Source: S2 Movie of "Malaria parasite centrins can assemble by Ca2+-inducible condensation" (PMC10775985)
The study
The authors ask how centrins, small calcium-binding proteins, gather at the centriolar plaque, the parasite's microtubule organizing center. They use purified proteins and imaging of Plasmodium falciparum blood stages grown in human red blood cells.

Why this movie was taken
Fixed-cell STED images showed centrin signals of varied shape, so living parasites were filmed. The parasites (NF54 strain) carry an episomal plasmid expressing PfCen1 (centrin 1) with a Halo tag, labeled with MaP-SiR-Halo dye (green). DNA is stained with SPY505-DNA (blue). No drug treatment is described. It is a single panel showing a close-up of the centriolar plaque region in one Z-slice at 37°C, deconvolved, with linear bleaching correction. There are 15 frames at 1 s intervals; the printed clock runs from 0 to 14 s. The caption gives a 100 nm scale bar, but none is visible in the two frames checked.

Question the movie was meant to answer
Does the PfCen1-Halo signal at the centriolar plaque change over seconds, and if so, how?

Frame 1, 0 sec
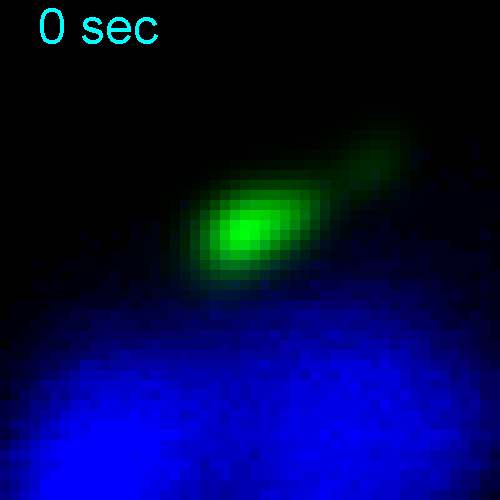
The centriolar plaque organizes microtubules in this blood-stage parasite, which replicates its nuclei inside a red blood cell without breaking down the nuclear envelope. In other work on P. falciparum, the plaque has no centrioles: a chromatin-free compartment inside the nucleus nucleates spindle microtubules, while centrins collect in an outer compartment on the cytoplasmic side. Centrins bind calcium through EF-hands and can self-associate. PfCen1-Halo is expressed here from an episome, so its signal reports the tagged pool, and total centrin is probably above its natural level.

At the start, PfCen1 is concentrated in one elongated main accumulation, densest toward one end, just outside the DNA. The dim gap between them fits centrin's outer position. From the other end, a much weaker extension leads to a small, faint lobe farther along the nuclear margin. This could be a protrusion of the same assembly or a second, smaller accumulation blurred into it by limited resolution. The DNA forms two denser masses joined by weaker signal, which could be a dividing nucleus or two neighbouring nuclei.

Filming each second tests whether this assembly holds its shape, as a rigid scaffold should, or rearranges. Movement through the single optical slice could mimic some changes.

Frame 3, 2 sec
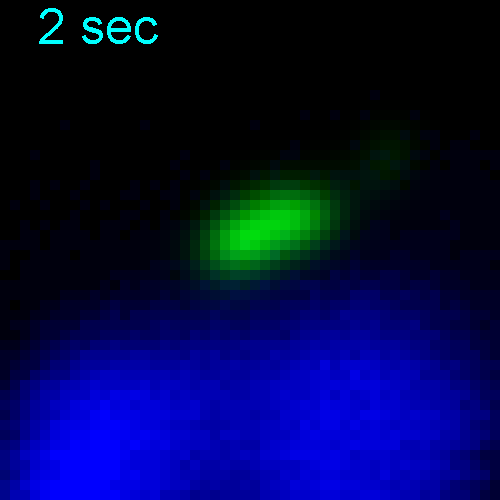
The PfCen1 assembly changes shape within seconds while staying at its site beside the nucleus. It first draws into a rounder, more concentrated body at 1 s, then by 2 s stretches again along the nuclear margin to about twice as long as wide, with PfCen1 spread more evenly along its length. The summed signal of the main body changes by only a few percent, and the change is too fast for synthesis or degradation of centrin, so existing protein is probably rearranging, or the assembly is being bent or turned. A deformable, loosely bound assembly would explain this more easily than a rigid scaffold. However, a stiff rod tilting would also look short and bright when seen more end-on, and a single slice cannot exclude that.

The faint lobe keeps roughly its place. It and its link to the main body dim together by about half at 1 s, and both partly recover by 2 s, when the lobe is drawn out into a short streak. Because the link fades with the lobe, this does not show whether the lobe is a separate accumulation or an extension of the same one, and there is no sign of fusion. The DNA masses keep their arrangement, so large-scale nuclear movement is unlikely to be the cause.

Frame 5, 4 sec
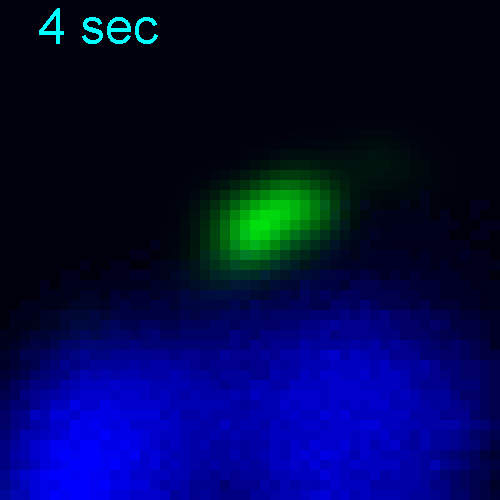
The PfCen1 assembly keeps fluctuating in shape without growing, splitting or leaving its place beside the nucleus. It becomes broader and rounder at 3 s, with PfCen1 concentrated in its middle, then is elongated along the nuclear margin again at 4 s, though less evenly filled than at 2 s. This repeated, reversible change fits a pliable assembly jostled by thermal motion or by its attachments, but a stiff body rocking through the optical slice remains possible.

The small lobe brightens to a compact spot at 3 s, with only a faint bridge to the main body, and by 4 s it is a dim haze. The clear dip between them at 3 s strengthens the case for a distinct PfCen1 accumulation, perhaps loosely tethered. Its earlier dimming therefore need not mean lost protein. The main body's summed signal shifts slightly the other way, down about 5% as the lobe brightens and up about 3% as it fades. PfCen1 transfer could do this, but so could focus, or a bleaching correction that keeps the total signal nearly constant. The DNA masses keep their arrangement.

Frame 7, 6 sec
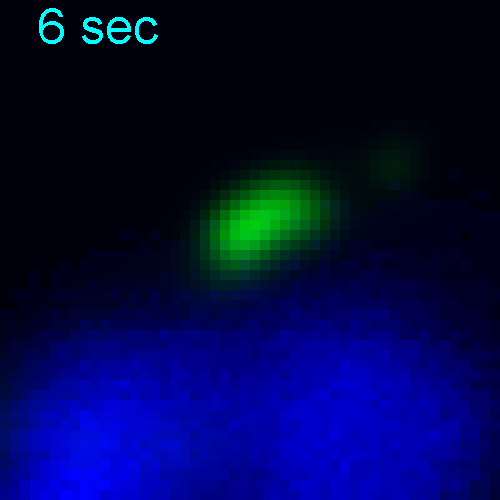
The PfCen1 assembly rearranges again and largely recovers its earlier form within two seconds. At 5 s PfCen1 is most concentrated at the end away from the small lobe, while the rest tapers toward the lobe and lies flatter along the nuclear margin. By 6 s it is again a fuller, oblique oval much like that at 4 s. Such a quick return suggests a compliant body fluctuating about a preferred shape, though rocking of a stiff one could look similar.

The lobe roughly doubles in signal at 5 s, joined to the main body by a faint bridge, then at 6 s is a dim spot across a darker gap. The bridge does not lead to fusion. Although the main body's peak is brighter at 5 s, its summed signal is about 12% lower than at 4 s and barely recovers at 6 s. The brighter peak therefore reflects concentration at one end more than extra PfCen1 in the slice, and a shared shift in focus does not simply explain lobe and body. Some PfCen1 could pass between them, but the loss of lobe signal at 6 s is not matched by an equal gain in the main body, so exchange is not shown. The DNA masses keep their arrangement.

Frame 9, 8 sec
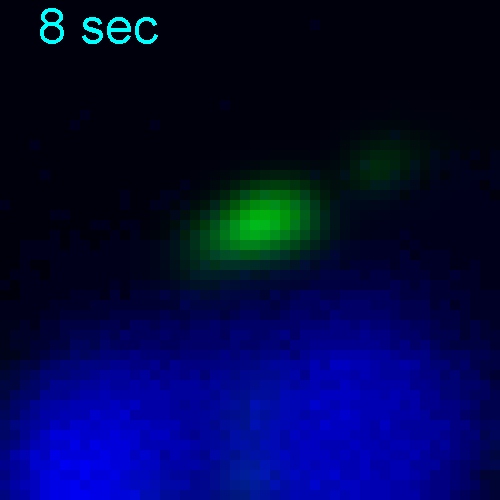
The PfCen1 assembly redistributes again, and the dense part of the main body is not fixed to one end. At 7 s PfCen1 forms a rounder body, densest toward the small lobe. By 8 s it is lower in peak and drawn out along the nuclear margin, tapering away from the lobe, the reverse of the taper at 5 s. A pliable assembly, or one whose PfCen1 can shift internally, would do this readily. A rigid rod would have to tilt one way and then the other.

The lobe almost vanishes at 7 s, to less than a quarter of its brightness a second later, and returns at 8 s in its usual place, across a dim gap. The main body's summed signal moves oppositely, rising slightly at 7 s and dropping by about a fifth at 8 s. A single focus shift dimming both together is therefore unlikely. The body loses far more signal at 8 s than the lobe gains, so transfer alone cannot account for it either. Independent rocking of the two through the slice is more likely, although some exchange is not excluded. The DNA masses broadly keep their arrangement.

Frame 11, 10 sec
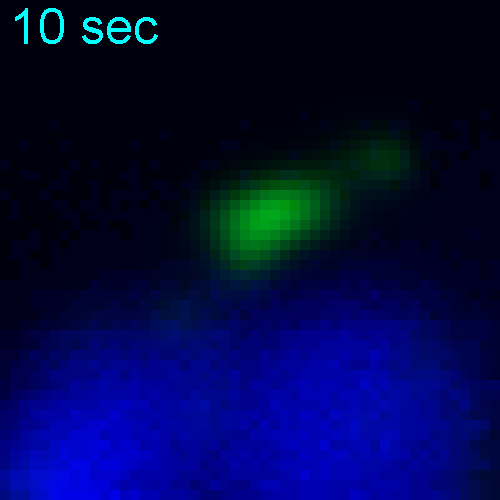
The PfCen1 assembly contracts into a compact form and then relaxes, without leaving its place beside the nucleus. By 9 s the tail of the main body pointing away from the small lobe has withdrawn, and PfCen1 is concentrated in a rounder, much brighter peak. By 10 s the peak has dimmed and PfCen1 spreads again into a broad oblique oval, but the tail seen at 8 s has not returned. Gathering and spreading of existing protein in a pliable assembly would explain this, as would a rod tilting toward the viewing axis and back.

The lobe persists and becomes joined to the main body by a continuous band of PfCen1 at 9 s, fainter but still visible at 10 s. This supports a loose tether over complete separation, although blur between two close accumulations could also fill the gap. The lobe stays distinct, so there is contact at most, not fusion. The DNA masses broadly keep their arrangement.

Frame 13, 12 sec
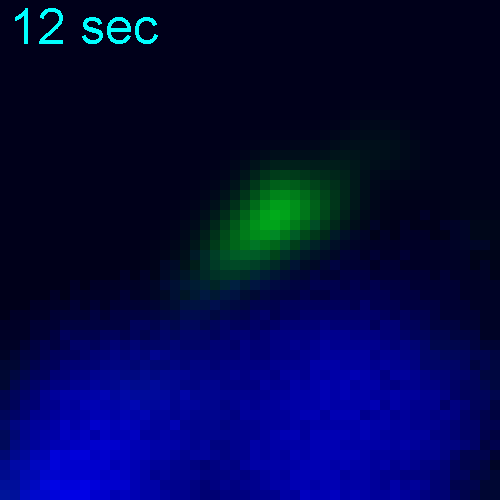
The PfCen1 assembly evens out and then stretches strongly, again growing the kind of tail seen at 8 s. At 11 s it is a smooth, evenly filled oval, little shorter than at 10 s. By 12 s it is longer than in any earlier frame, about a fifth longer than at 8 s, and tilted more steeply toward the DNA, with PfCen1 densest toward the small lobe and a dim tail tapering the other way. The tail missing at 10 s is therefore back, so its withdrawal was reversible, as expected of a pliable assembly that fluctuates rather than disassembles.

The lobe dims at 11 s to a separate spot behind a darker gap, so the band seen at 9 and 10 s did not lead to fusion. At 12 s it is only a haze, with PfCen1 fading continuously from the main body toward its site and no separate peak. Tail and lobe appeared together at 8 s, but now the tail appears as the lobe fades. That variable pairing is hard to get from one rigid rod simply tilting, though tilt combined with focus drift could produce it. PfCen1 transfer from lobe to tail is unproven. The DNA masses broadly keep their arrangement.

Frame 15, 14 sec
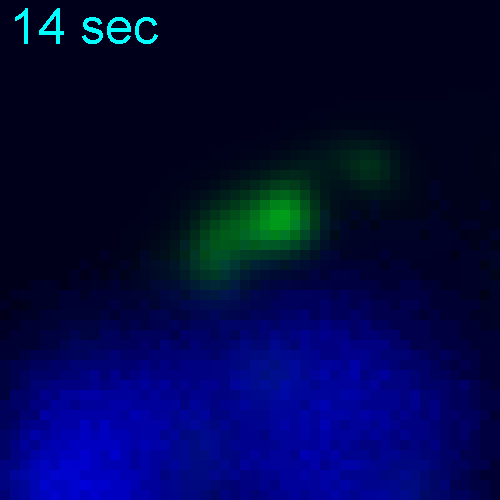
The PfCen1 assembly rounds up once more and then stretches unevenly, ending the movie in a shape not clearly seen before. At 13 s the tail has been drawn in, leaving a compact oval. By 14 s PfCen1 is densest at the end toward the small lobe, and a dimmer arm forms a distinct shoulder reaching the other way and curving slightly toward the DNA. The two unequal parts, after a smooth oval one second earlier, fit a pliable assembly. The curve itself is weak evidence: its offset is only about a tenth of the body's length, no larger than at 6 or 12 s, and a stiff curved body turning, or motion during image capture, could also produce it.

The lobe returns at 13 s and is a compact spot by 14 s, with the dense end of the main body now closer to it but still not fused with it. Its return rules out lasting loss at 12 s.

Over 14 s, PfCen1 stays anchored beside largely stable DNA masses while its shape fluctuates, without a clear lasting trend, although its two longest forms come at 12 and 14 s. A soft, condensate-like assembly is plausible, but these frames test neither PfCen1 exchange nor calcium dependence.

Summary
In other work on *P. falciparum*, the centriolar plaque nucleates spindle microtubules from inside an intact nuclear envelope, while calcium-binding centrins gather on its cytoplasmic side [PMC8473725]. Here PfCen1-Halo, expressed from an episome, forms one main accumulation just outside two connected DNA masses, with a small, weak lobe farther along the nuclear margin.

The accumulation stays at its site while its shape fluctuates. At 0 s PfCen1 is densest toward the end away from the lobe. The body is a fuller oval at 4 s and tapers away from the lobe at 8 s. It is compact and bright at 9 s, broad at 10 s, drawn out with a tail at 12 s, and at 14 s divided into a dense end nearest the lobe and a dimmer, slightly curved arm. The lobe fades and returns, sometimes bridged to the main body but not seen to fuse with it. The DNA masses broadly keep their arrangement. Existing PfCen1 is probably rearranging within a pliable, anchored assembly, since synthesis or degradation would be too slow.

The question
Yes, the PfCen1 signal changes from one second to the next. The main body goes from about 1.35 to nearly 2 times as long as wide and often lengthens in one frame and shortens in the next, so the real motion may be faster than the sampling. Its dense region shifts, and the lobe fades and returns, without net growth, splitting or lasting fusion. In the study's other parasite film, a round PfCen1 focus stays between 1.0 and 1.2, so imaging jitter of the size seen there would not explain the larger changes here. The frames at 0, 8, 9, 12 and 14 s show them best. The reversal of the dense end between 5 and 8 s argues more strongly against a simple rod than the slight curve at 14 s.

The movie answers clearly that the signal changes, but only partly how. Tilt or focus drift in a single slice could produce some changes. Peak PfCen1 falls by over a third and DNA also dims, while the corrected total PfCen1 signal falls only about 14%, so residual bleaching or defocus is likelier than PfCen1 loss. Liquid-like behaviour and exchange remain untested.

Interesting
1. The small PfCen1 lobe keeps returning near the same place, and the main body's summed signal tends to fall when the lobe brightens. It could be a tethered satellite of the plaque that trades PfCen1 with it, or part of a second or duplicating plaque. I am fairly sure it persists, but unsure what it is. The opposing trend is borderline, fails at 9 s when both rise, and could be partly imposed by bleaching correction. Fast volumetric imaging with a second outer-plaque marker and a microtubule label would help, as would bleaching one body and watching the other.

2. The dense region shifts and the body lengthens and shortens while staying beside the nucleus. Attachments to the envelope might hold a soft assembly in place, and forces from the intranuclear microtubules might reach it through the plaque. Confidence is moderate for deformation and low for pulling. Brief microtubule depolymerization, with fixed cells as a motion control, would test this.

3. Faint patches in the PfCen1 channel over or beside the DNA are almost absent for the first seconds, then increase and appear in different places from frame to frame. A similar background grows in the other parasite film, so noise raised by bleaching correction and shaped by deconvolution is likelier than PfCen1 leaving the plaque. Raw data and a Halo-only control would settle this.

